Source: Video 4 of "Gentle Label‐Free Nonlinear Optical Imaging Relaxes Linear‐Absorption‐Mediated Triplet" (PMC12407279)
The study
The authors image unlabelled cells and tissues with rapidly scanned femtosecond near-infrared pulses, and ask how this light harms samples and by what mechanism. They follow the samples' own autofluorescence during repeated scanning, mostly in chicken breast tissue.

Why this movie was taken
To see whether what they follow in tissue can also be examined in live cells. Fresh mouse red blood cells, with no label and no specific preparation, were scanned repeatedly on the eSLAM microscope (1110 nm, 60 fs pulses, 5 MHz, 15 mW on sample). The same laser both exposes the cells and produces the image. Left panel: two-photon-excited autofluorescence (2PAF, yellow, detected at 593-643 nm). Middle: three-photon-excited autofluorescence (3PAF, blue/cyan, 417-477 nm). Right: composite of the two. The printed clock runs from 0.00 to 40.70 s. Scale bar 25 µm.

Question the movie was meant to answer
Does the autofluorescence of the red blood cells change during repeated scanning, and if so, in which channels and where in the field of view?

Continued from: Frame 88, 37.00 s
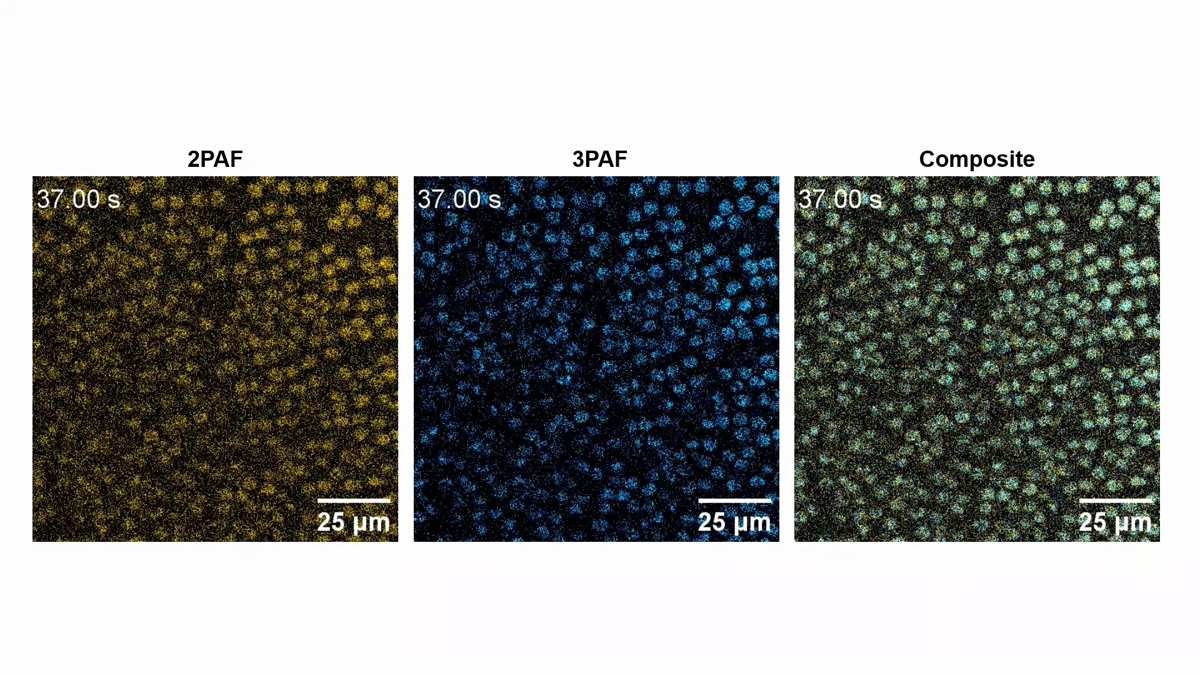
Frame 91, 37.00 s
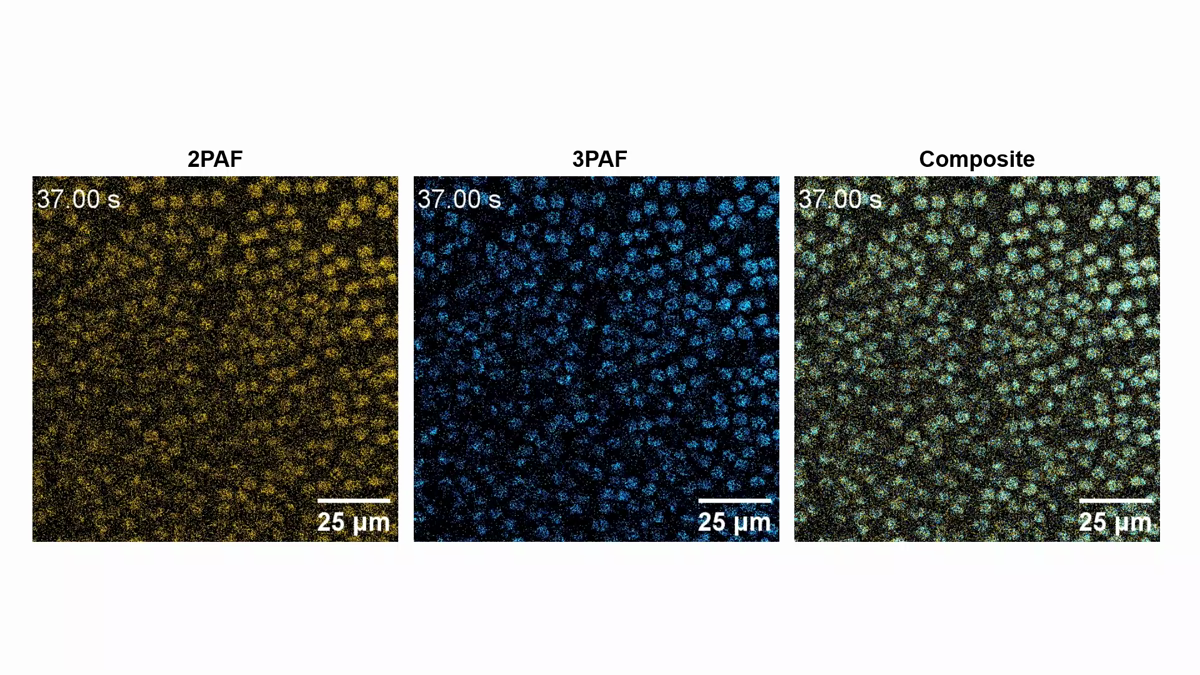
The red cells show no change here, because the clock still reads 37.00 s and the same scan is shown again: each disc keeps its position and its pattern of 2PAF and 3PAF. No further light dose or time for cell metabolism is recorded, so the steady signal says nothing about whether the photochemistry is slowing or the cells are coping with it.

The ring-like cells near the top gain no new support from a repeated scan. Flat-lying biconcave discs and photon noise both remain possible readings. The slight dip in both channels since 35.15 s is likewise untested and is within normal flicker.

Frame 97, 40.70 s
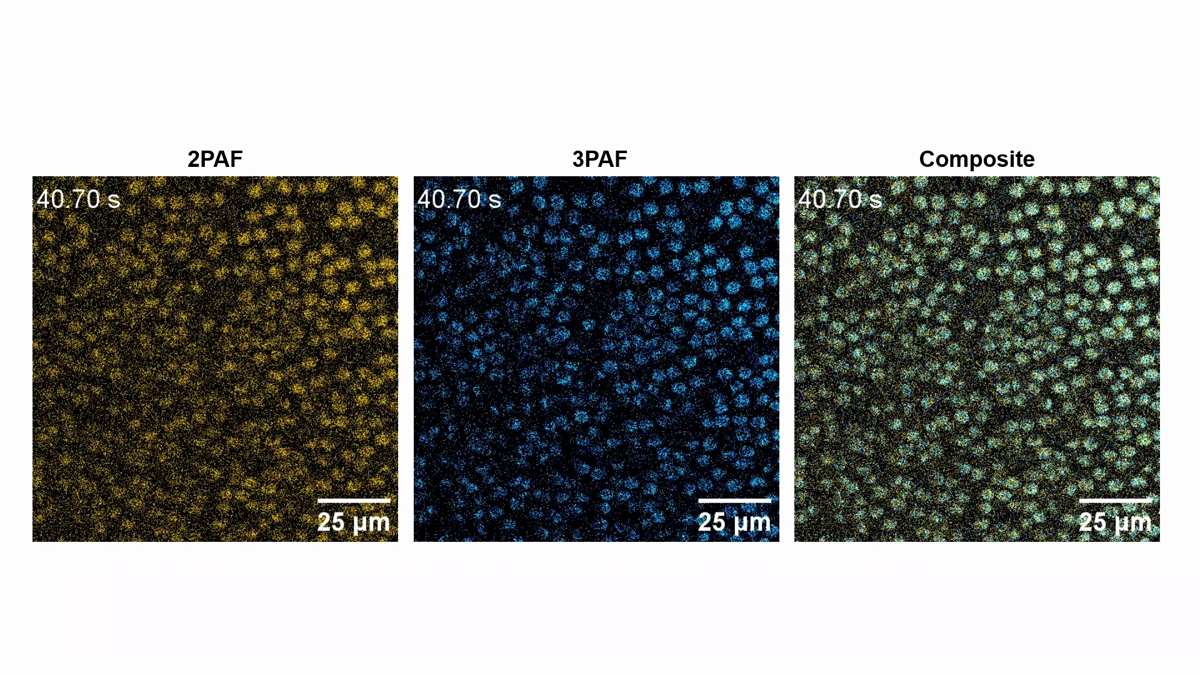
The red cells end the recording brighter than they began, in both channels and across the whole field. From 37.00 to 40.70 s both rise again by about 3–4%, with no dip in 3PAF, and the final scan is the brightest of the series. Displayed disc brightness is now about a third above the first scans in 2PAF and in 3PAF. Cells on the right and along the top remain brightest because they began so; those toward the lower left have gained a similar fraction in 2PAF and slightly more in 3PAF.

A few cells near the top still show dim centres, as in other scans, so these look like disc shape or photon noise and not emptying of cells.

Over the whole movie the signal stays nearly level for about 8–13 s, then climbs steadily without a plateau. This fits a broadly emitting product of haem or haemoglobin accumulating with dose, and it could hide some NAD(P)H loss. Cell outlines do not sharpen, so focus is a weaker explanation, though settling could contribute. The product remains unidentified. The cells stay round and separate, with no visible lysis; that does not show they are undamaged, since haem oxidation could precede any membrane failure.

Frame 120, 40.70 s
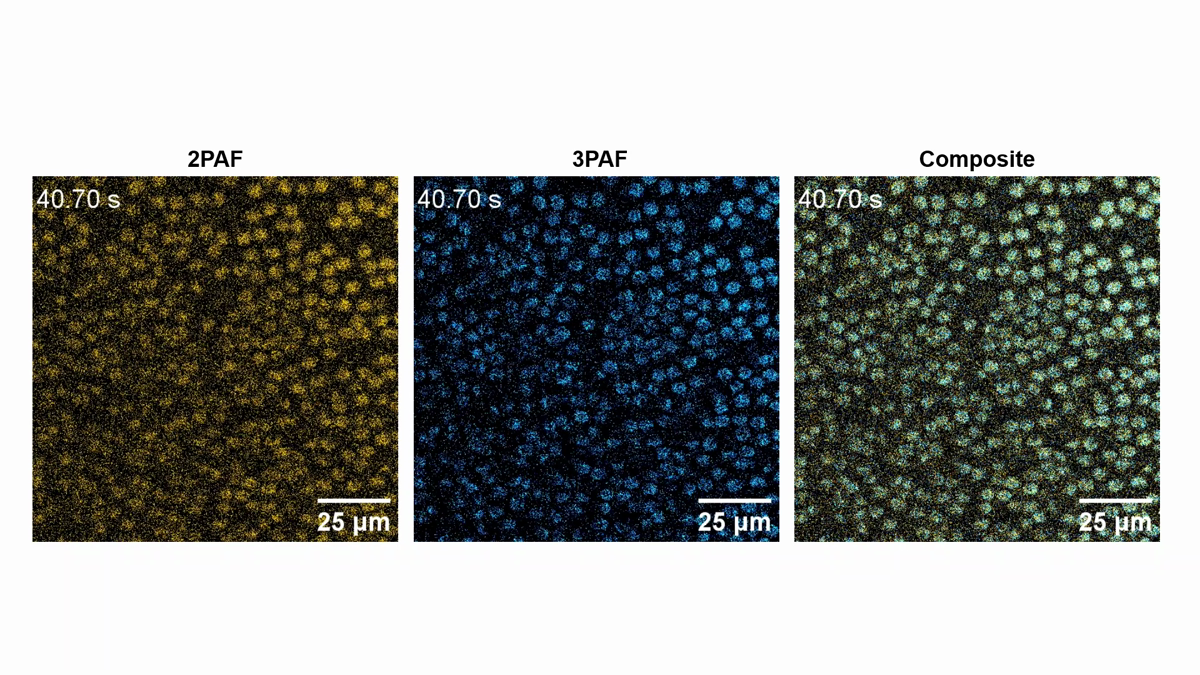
The red cells show no change here, because the clock still reads 40.70 s and the final scan is simply held: each disc keeps its position and its 2PAF and 3PAF. No further light dose is recorded, so the movie cannot show whether the field-wide gain in both channels would level off, keep rising or end in lysis. It also cannot show whether the cells' reductases and glutathione would reverse any haem oxidation once scanning stopped.

The raised 3PAF does not report the state of NAD(P)H on its own. A broadly emitting haem product could add to this band and hide a loss of NAD(P)H, so the signal rules out only a large, uncompensated loss. A slow, graded product of haem or haemoglobin inside apparently intact cells remains the likeliest reading, with settling into focus still possible.

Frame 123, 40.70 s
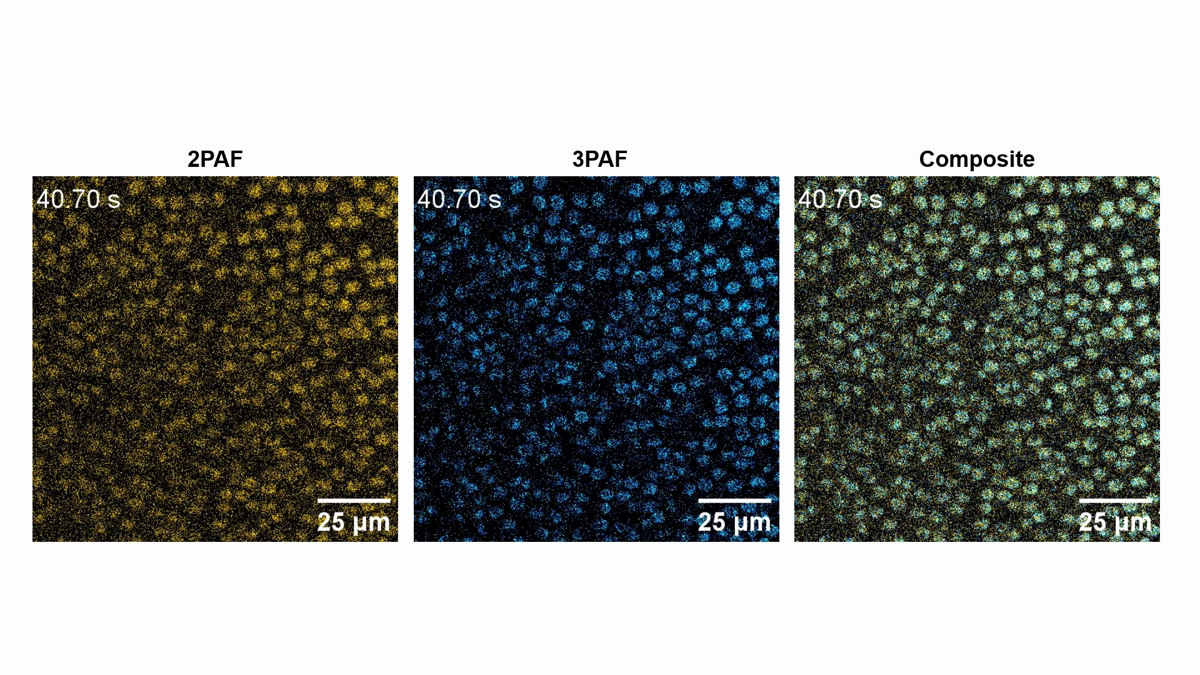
The red cells show no change here: the clock still reads 40.70 s and the final scan is simply held, with every disc keeping its position and its 2PAF and 3PAF. No further dose or time for metabolism is recorded, so this steady signal says nothing about whether the photochemistry has stopped or the cells have recovered.

The held scan still shows the end state of the response: 2PAF and 3PAF raised in cells across the whole field, by similar fractions in initially bright and initially faint cells. A slowly accumulating product of haem or haemoglobin inside apparently intact cells remains the likeliest reading, with settling into focus not excluded.

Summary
Mouse red blood cells are membrane-bound packets of haemoglobin without nucleus or mitochondria. Glycolytic NADH helps return oxidised haem iron to its oxygen-binding form, and NADPH keeps glutathione reduced. Haem absorbs strongly and quenches fluorescence, so the cells start dim: at 0.00 s, 3PAF marks separate discs, while 2PAF barely does so outside the upper right.

For about the first 8–13 s the cells show no convincing change. By 18.50 s both 2PAF and 3PAF have risen, and both keep climbing to 40.70 s without a plateau. By then displayed disc brightness is about a third above the start in each channel. Cells toward the lower left remain dimmest, because they began dim, but they brighten by a similar fraction.

The cells jostle but stay discrete, without visible lysis. A fluorescent product of haem or haemoglobin, accumulating with dose, is the likeliest explanation, but it is inferred. NAD(P)H loss could be hidden beneath it, and settling into focus could contribute.

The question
Yes: the red cells' autofluorescence rises during scanning, in both channels and across the field of view; compare 0.00 s with 18.50 and 40.70 s. The mean 2PAF of each quadrant ends about 18–24% above the first scans, and 3PAF about 22–35%, with the largest 3PAF fraction at the lower left. The rise lies in the cell bodies generally, not in isolated bright spots, so it is homogeneous. It is easiest to see on the right and along the top only because those cells were brighter from the start. The percentages are on the movie's display scale. The movie does not establish the cause: it has no unexposed or lower-dose control, and focus is not locked, although the cell outlines do not sharpen as the signal rises.

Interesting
First, neighbouring cells brighten together, none flares, and the spread between cells hardly changes. This could mean that they share similar haemoglobin content and dose, with no sharp threshold for individual cells. By contrast, the hamster kidney cells in another movie of this study develop isolated intense spots without a field-wide rise. Light-induced fluorescent haemoglobin photoproducts are known from other work [PMC11594999]. Confidence is moderate. Tracking single cells at several powers, with focus locked, would test it; emission spectra and lifetimes, compared with oxyhaemoglobin, methaemoglobin and carbon monoxide-bound haemoglobin, could help identify the source.

Second, initially bright and faint cells gain by similar fractions. In brain tissue under picosecond pulses, the rate of damage-induced fluorescence rises steeply with power [PMC4208781]. If haemoglobin behaves likewise and the starting gradient were uneven light intensity, the brighter cells should have gained more. The gradient may instead reflect depth or collection, the reaction may depend less steeply on power, or settling may add to the dim side. Confidence is low. A map of the illumination and a depth stack before and after scanning would separate these.

Third, the cells stay discrete while both signals rise, so altered haemoglobin chemistry may precede membrane failure. Confidence is low to moderate, because small leaks would be invisible. Longer exposure with a membrane-impermeant dye, plus methaemoglobin measurement and a dark recovery period, would test the order and any repair.

